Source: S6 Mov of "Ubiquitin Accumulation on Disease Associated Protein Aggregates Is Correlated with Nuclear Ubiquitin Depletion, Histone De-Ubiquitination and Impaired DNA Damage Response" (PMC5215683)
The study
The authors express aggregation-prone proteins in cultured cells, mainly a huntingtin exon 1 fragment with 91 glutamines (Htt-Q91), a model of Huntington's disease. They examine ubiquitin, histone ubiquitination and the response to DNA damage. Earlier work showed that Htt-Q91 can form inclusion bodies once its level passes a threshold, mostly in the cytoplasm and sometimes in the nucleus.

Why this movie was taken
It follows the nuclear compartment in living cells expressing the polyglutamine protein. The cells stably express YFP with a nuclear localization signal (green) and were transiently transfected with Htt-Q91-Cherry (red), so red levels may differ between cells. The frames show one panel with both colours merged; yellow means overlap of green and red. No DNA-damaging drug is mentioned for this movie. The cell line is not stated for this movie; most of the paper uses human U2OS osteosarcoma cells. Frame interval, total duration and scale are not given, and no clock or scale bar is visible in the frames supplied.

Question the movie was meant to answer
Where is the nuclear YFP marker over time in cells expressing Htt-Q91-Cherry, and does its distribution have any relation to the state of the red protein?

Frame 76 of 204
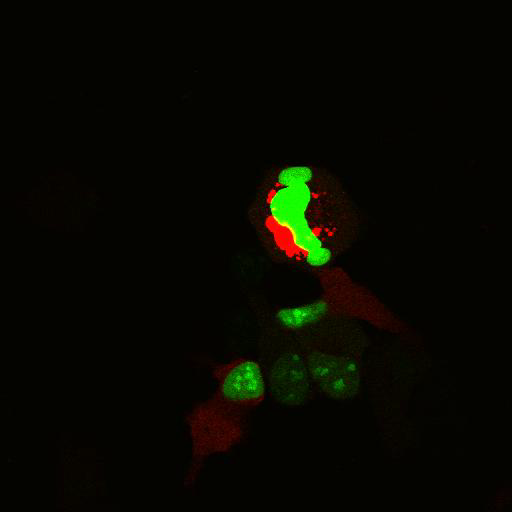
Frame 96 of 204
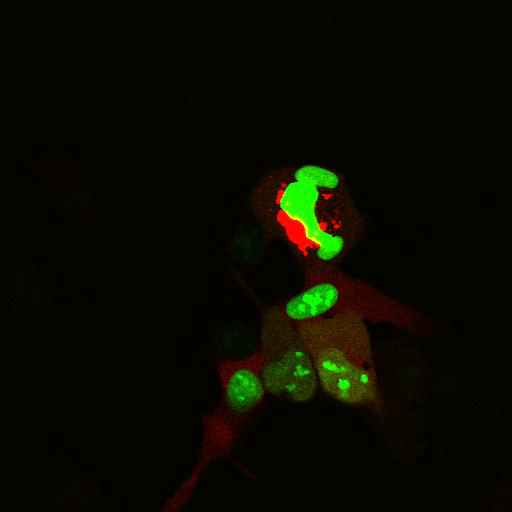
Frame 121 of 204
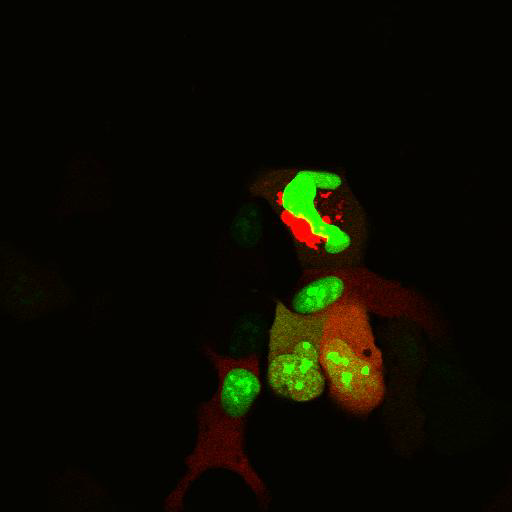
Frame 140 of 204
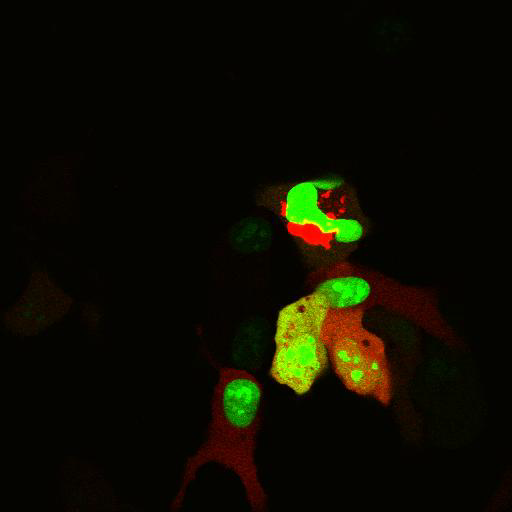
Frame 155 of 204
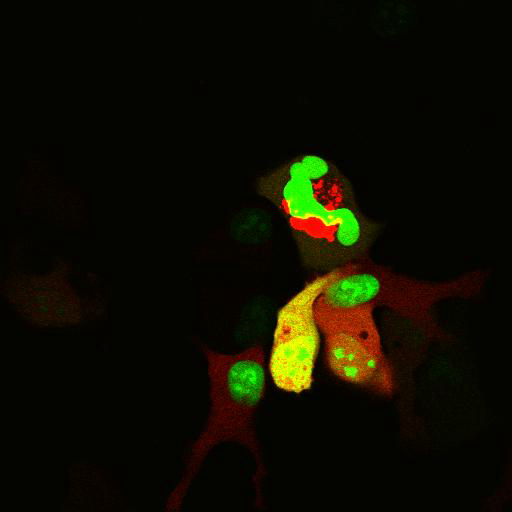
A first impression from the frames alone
Both proteins cross the nuclear border without a visible inclusion. Seen: from their first clear appearance both cells hold YFP-NLS in the cytoplasm and dispersed Htt-Q91 about as strong in the nucleus as outside. Neighbours with similar Cherry exclude Htt-Q91 from the nucleus and keep YFP inside. Established: weak import alone would lose NLS cargo but would not readily let in a protein that is otherwise excluded. Inference: the cells fall into two states, tight and leaky, that total Htt-Q91 level does not predict. Submicroscopic oligomers, pore damage, a failed post-mitotic envelope or unrelated stress could set the state. This complicates a simple reading in which the inclusion causes mislocalization.

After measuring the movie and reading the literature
Some cells mix nucleus and cytoplasm without clumps
In one movie of cells making a Huntington's disease protein, five of ten measured cells had partly lost the separation between nucleus and cytoplasm without a visible protein clump, while neighbours with similar amounts of the protein kept it.

What is missing comes first. This is one movie with no Q25 or untransfected cells, no transport or rupture reporter and no stack. The start of the leaky state was not filmed, and I did not score cells blind. The cause is therefore untested.

Cells normally hold an NLS-tagged protein in the nucleus, and Htt-Q91-Cherry here is mostly kept out. Two touching cells lose both separations without a visible inclusion. Their red nuclear/cytoplasmic ratio is mostly 0.75-1.0 and YFP is usually only 2-4-fold nuclear. In frames of matched Cherry brightness, from two leaky and two tight cells, median red ratio is 0.91 against 0.24. The most Cherry-rich cell was tight before it aggregated. Counting three more leaky and two dim tight cells gives 5 leaky and 5 tight of 10. The red ratio alone overlaps at its extremes (tight up to 0.60, leaky down to 0.58); YFP divides the groups better. Because I classed cells by eye using both colours, I withdraw the significance test. Bleed-through, blur and large inclusions are disfavoured, but LEFT clips late and small inclusions remain possible.

The mechanism is over-read in the original note. It argued that weak import could not admit an excluded protein. But the N17 segment of huntingtin exon 1 is a CRM1-dependent export signal, so failing transport could produce both changes without a hole. RIGHT keeps partial YFP enrichment for over 100 frames, consistent with this; LEFT drifts towards full mixing, which fits rupture or dying equally well.

The paper already counts this class. Fig 6 shows about 10% disrupted nuclei with soluble Q91 and about 10% with Q25, against about 50% with inclusions. This makes a general, repeat-length-independent cause most likely, though 5 of 10 here is higher than 10%. Another U2OS study finds rupture in 7-8% of cells with non-expanded or cytosolic polyQ and 2% of controls. What remains new is the joint behaviour of the two proteins and the matched-level comparison, within these ten cells.

The movie also sits awkwardly with its caption: in its one inclusion cell, cytoplasmic YFP rises only from about 4 to 7 around aggregation and more much later. One cell cannot overturn the paper's population count.

Verdict: a real observation, an unproven mechanism, and a modest new view of a known background class.

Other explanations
1. Envelope rupture or incompletely rebuilt post-mitotic envelope (25%). For: both proteins mix; LEFT and RIGHT are adjacent and appear together; LEFT approaches full mixing. Against: no rupture or recovery seen in them, RIGHT stays 2-4-fold enriched in most frames. Mitosis was not filmed, so untested.
2. Submicroscopic Q91 oligomers damaging pores or envelope (10%). For: no visible inclusion needed; soluble Htt oligomers are known (PMC3011017). Against: Q25 gives about the same 10%; the most Cherry-rich cell was tight before aggregation. Needs an oligomer readout; not run.
3. Smaller Cherry product plus saturated YFP import (under 5%). Needs two faults in the same cells; leaky nuclei have YFP 52-107 versus 68-202 in tight ones. Needs a blot; not run.
4. Overlap, bleed-through or display artefact (under 5%). Matched neighbours and the YFP-filled protrusion argue against; no z-stack.
5. Hidden inclusion (under 10%, can coexist with the others). The inclusion cell's diffuse Cherry collapses from about 248 to 15, whereas RIGHT and LEFT keep or raise theirs. Small inclusions, or late ones in LEFT, not excluded.

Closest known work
Nearest: PMC5215683 (source, opened): same assay, inclusion-free disruption in about 10% of soluble Q91 and Q25 cells. Left as new: the two-protein joint behaviour and the Cherry-matched comparison, in one movie.
PMC11329780 (passages opened): U2OS RFP-NLS live imaging; ruptures in 2.0% of controls, 7.2% with non-expanded and 7.7% with cytosolic polyQ, more with nuclear aggregates; notes altered shuttling as an alternative. Differs: rupture and repair of a marker; no two-protein test in diffuse cells in the passages read.
PMC11753208 (passages opened): N17 is a CRM1-dependent export signal.
PMC8519404 (passages opened): lower Ran N/C in HD neurons; cites stress-linked leakiness and Ran-gradient collapse.
PMC3011017 (passages opened): soluble Htt oligomers and toxicity; no nuclear-barrier readout seen.
Abstract only: PMC3386994, PMC2593798.
Could not be opened: PMC5479704 (Gasset-Rosa 2017), PMC3596850 (Maiuri 2013); the source's reference 49 was not read. Novelty is therefore judged on an incomplete search.

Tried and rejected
Bleed-through, nuclear blur, repeated frames and a large hidden inclusion: disfavoured. Fisher test: withdrawn, classes not scored independently. S5 lower cell: nuclear red rises from 21 to 193 before aggregation but cytoplasm clips at 255 and 53BP1 N/C stays 1.7-2.0, so not counted. S5 upper-cell ratios jump (0.25-0.70) with box position and were not used. LEFT after f140: clipped, nuclear boundary lost; the boxes would give YFP N/C 1.7-1.9 again, not used. LEFT f60 box hit a neighbour's nucleus. Top-cell residual red N/C about 0.9 after aggregation may be YFP spill, not interpreted; if real it would mean that cell lost Htt exclusion while keeping YFP, against obligatory coupling. Nucleolar red is lower than nucleoplasmic red in RIGHT, as expected for real nuclear Cherry, but colour compression could mimic it.

